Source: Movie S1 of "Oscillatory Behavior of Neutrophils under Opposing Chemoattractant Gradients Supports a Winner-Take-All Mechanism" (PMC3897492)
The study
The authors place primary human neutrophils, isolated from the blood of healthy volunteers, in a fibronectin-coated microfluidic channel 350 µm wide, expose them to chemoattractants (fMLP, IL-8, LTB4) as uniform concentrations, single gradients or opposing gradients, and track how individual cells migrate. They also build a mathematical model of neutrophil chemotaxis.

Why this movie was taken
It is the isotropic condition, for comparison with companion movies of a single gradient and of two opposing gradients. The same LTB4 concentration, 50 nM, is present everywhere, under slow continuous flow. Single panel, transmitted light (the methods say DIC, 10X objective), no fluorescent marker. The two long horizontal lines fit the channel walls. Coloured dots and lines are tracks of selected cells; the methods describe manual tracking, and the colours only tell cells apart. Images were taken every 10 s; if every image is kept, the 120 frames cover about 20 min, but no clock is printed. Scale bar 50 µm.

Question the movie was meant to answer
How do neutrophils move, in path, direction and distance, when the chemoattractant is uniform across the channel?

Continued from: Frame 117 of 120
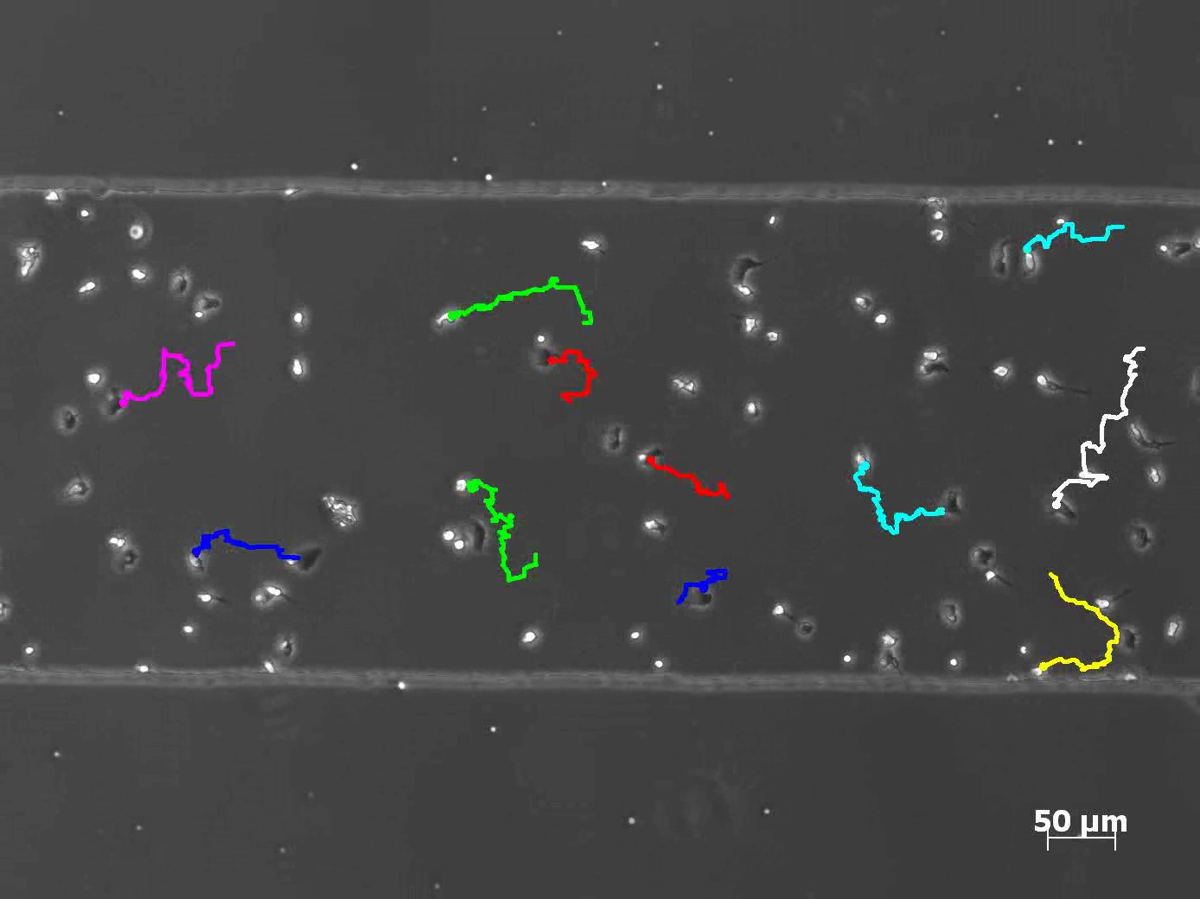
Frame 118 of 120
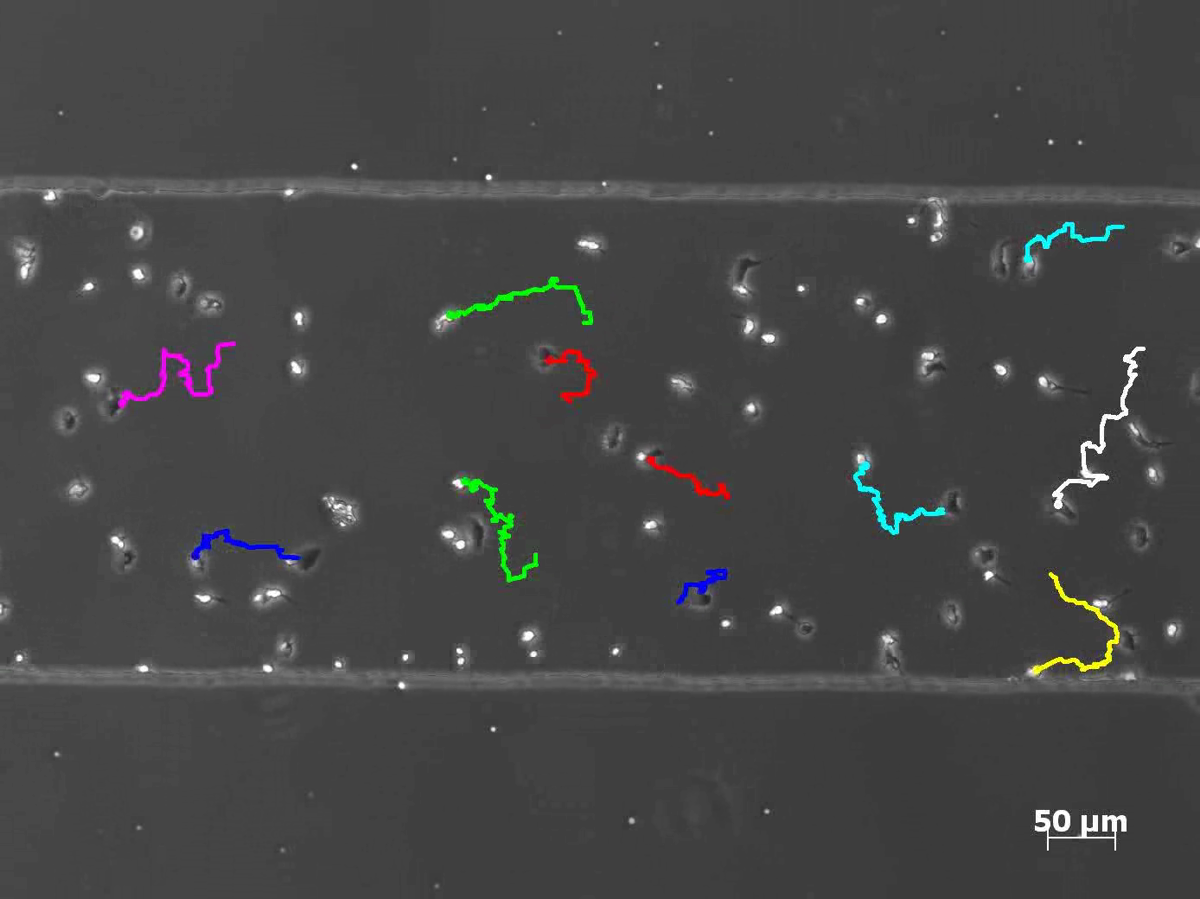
The attached neutrophils continue their slow, unsynchronised crawl, and this single step (about 10 s if every image was kept) is too short to show new steering. The cell creeping along the lower wall and the upper mid-channel cell on the hooked path each add roughly 3–4 µm leftward, while most other tracks gain almost nothing.

Several untracked mid-channel cells, including the one with the curved tail, also edge about 2–3 µm left, whereas debris outside the channel and many neighbouring cells stay put, so this is not stage drift. At upper left, the cell that was moving right edges a little farther right. The leftward lean is therefore not confined to tracked cells, but it is not universal. Shifts this small cannot separate a weak flow bias from chance.

Loose bodies again turn over, including one that had sat beside the hooked-path cell, so that spot was probably a passing body. Several now lie along the lower wall, where slow flow may let them linger, but their direction remains unreadable.

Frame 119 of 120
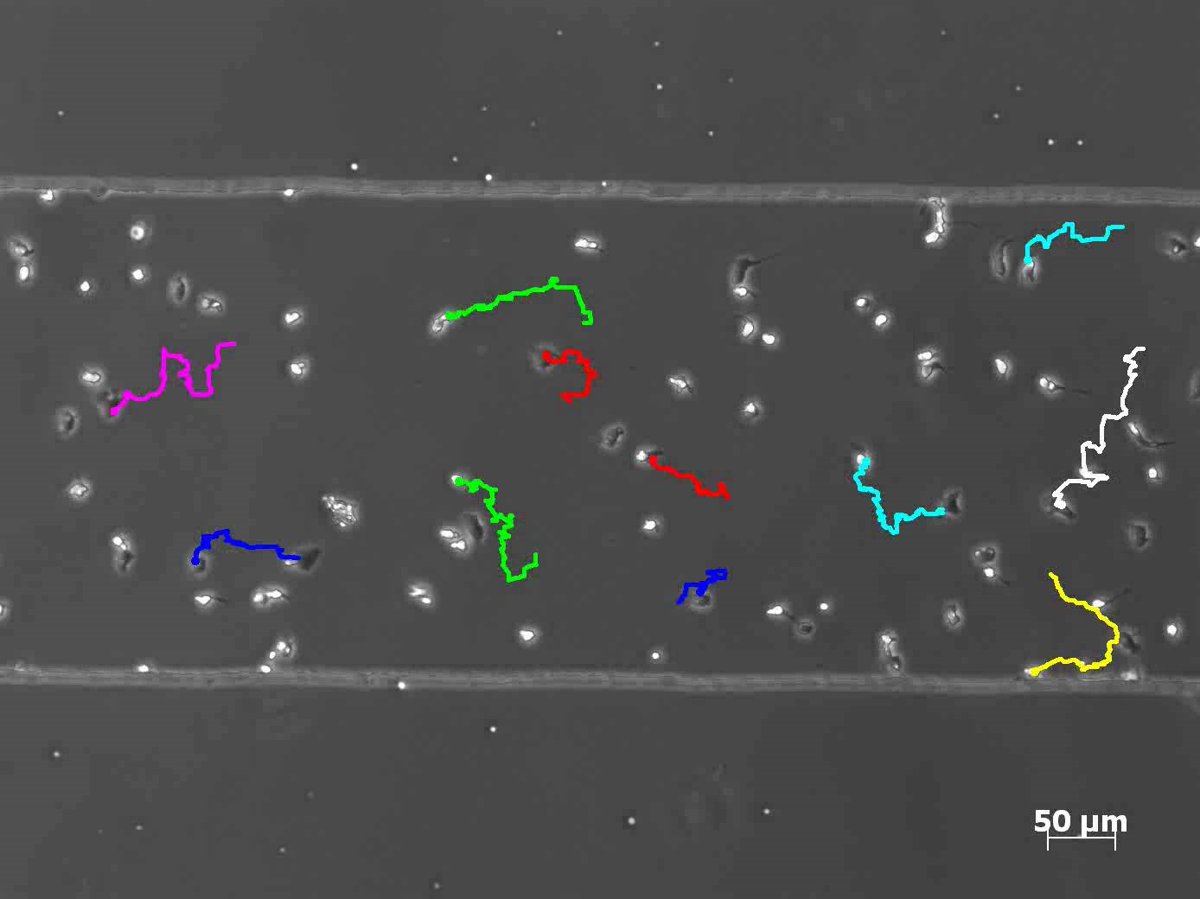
The attached neutrophils keep crawling slowly and without synchrony, and this single step (about 10 s if every image was kept) shows no new shared steering. The twice-turning cell's track gains roughly 9 µm down and leftward, but its flat body was already near that endpoint, so the track is catching up rather than recording a sprint. An untracked cell to its upper right edges about 4 µm left while the neighbour below it holds its place, so the leftward lean remains patchy even between close cells.

Nearly all the loose bodies lining the lower wall are gone, so my suggestion that slow flow lets them linger there looks wrong; even near the wall they are probably swept along within one image. A larger, double-spotted body has appeared lower mid-channel. It is about neutrophil-sized and may be a cell newly arriving by flow, but one image cannot show whether it has adhered.

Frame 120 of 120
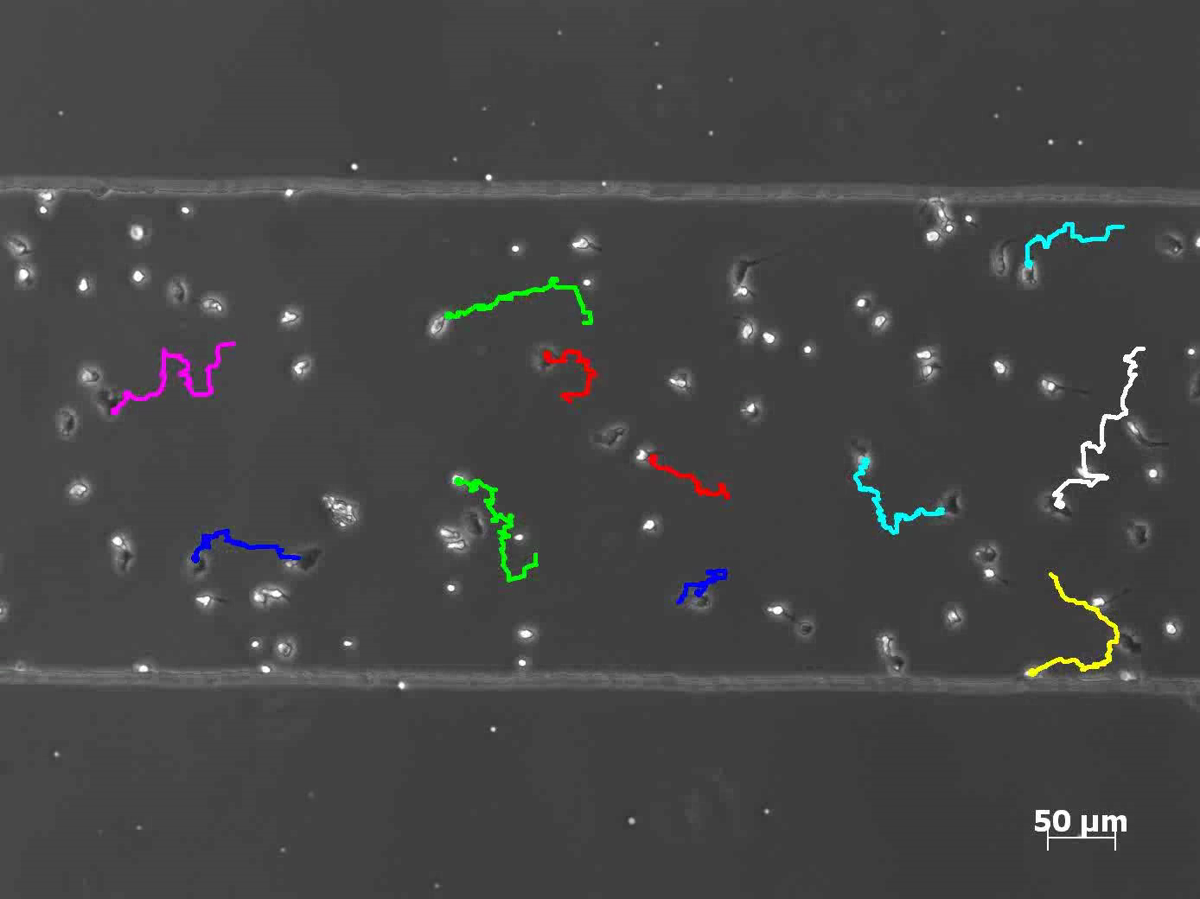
The attached neutrophils end as they have been throughout: motile, unsynchronised and showing no shared turn in this last step (about 10 s if every image was kept). The lower-wall cell and an untracked flat mid-channel cell edge about 3 µm left, while one at left edges about 2–3 µm right. The double-spotted body I thought might be a newly arriving cell is gone, so it was probably carried past by flow without adhering.

Over the whole movie, uniform LTB4 supports chemokinesis: tracked cells finish roughly 15–130 µm from their starts, by bent paths. Cross-channel displacements are mixed, as expected without a gradient across the channel. Along it, ten of 11 lie left of their starts. Untracked cells lean the same way: of those followed through either half of the movie, 27 end more than 3 µm left and five right. Migration is therefore random across the channel but biased along it, and this is not an effect of which cells were tracked. Flow-biased polarity, or an unintended gradient, is my best guess; the unknown flow direction leaves it untested.

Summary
Neutrophils on fibronectin convert uniform LTB4 into chemokinesis. From other work, BLT1–Gi signalling (PMC8894450 for the coupling) drives a Rac-dependent front and a myosin-contracted rear. With occupancy similar all around, the front's position is probably set by internal feedback. Times assume every image was kept. Tracked cells were moving by frame 15 (about 2.3 min), the quicker ones at roughly 6–9 µm/min, and they ran for minutes, paused and turned individually. Two loose bodies that arrived mid-channel flattened within about 1.5 min, by frame 18. One cell nearly reversed by frame 26 (4 min). Another made a smooth U-turn by frame 52 (8.5 min) and a second by frame 76 (12.5 min), so at least some turns look like steering of an existing front. A contacting pair separated by frame 85 (14 min). Single steps (frames 58–62) showed no shared turn or lasting shared contraction, although single cells rounded up. A leftward lean along the channel ran from the first minutes to the end, in tracked and untracked cells, fading only around frames 76–95. By frame 120 (about 20 min) the 11 tracked cells lay about 15–130 µm from their starts. Flow carried loose bodies past throughout.

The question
Neutrophils in uniform LTB4 migrate actively along bent, individual paths, with runs, pauses and occasional reversals. Net distances in about 20 min are roughly 15–130 µm, median near 75 µm. Across the channel, directions are mixed and average close to zero, as expected without a cross-channel gradient. Along the channel, ten of 11 tracked cells end left of their starts, by about 50 µm on average, and untracked cells lean the same way in both halves of the movie (14 left and two right, then 13 and three). Movement is therefore random across the channel but not along it. In the single-gradient companion, by contrast, most cells also move toward one wall. Frames 15, 52, 76, 105 and 120 show the paths and the lean.

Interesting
1. The whole population leans leftward along the channel, not just the tracked cells, and stage drift is excluded. Moving cells lean left in both companion movies too, so the bias does not depend on how LTB4 is arranged; something common to the set-up, such as flow, is likelier than an accidental LTB4 gradient. In other work, human neutrophils on ICAM-1 moved downstream under much stronger defined flow (PMC10651737). The lean is clear; its cause is a guess, because the flow direction here cannot be read. Reverse or stop the flow, with and without LTB4.

2. Some cells hardly move. One flat cell stays beside the start of the left-hand leftward runner's track from frame 1 to 120, while that runner crawls away; its outline keeps changing, so it is probably active but over-adherent. Right of centre near the lower wall, a round, ring-like cell keeps its place from about frame 15 while a compact neighbour stays beside it; that cell may be differently activated or dying. Immobility is sure; cell state is unknown. Test with viability and BLT1 staining, active-integrin imaging and graded fibronectin.

3. Neighbouring neutrophils switch oppositely between compact and flattened forms (frames 52–76 and 85–95), and one tracked cell goes from flat to compact in about half a minute (frames 58–61), suggesting reversible, cell-intrinsic control of spreading, probably Rac–myosin balance. I am fairly sure of the switching, since cells change in place and hold the new state for many images, although passing bodies and brief rises in image brightness can mimic single-image changes; the mechanism is untested. Image actin and myosin reporters at higher magnification, in neutrophil-like HL-60 cells, with Rac or ROCK inhibitors.

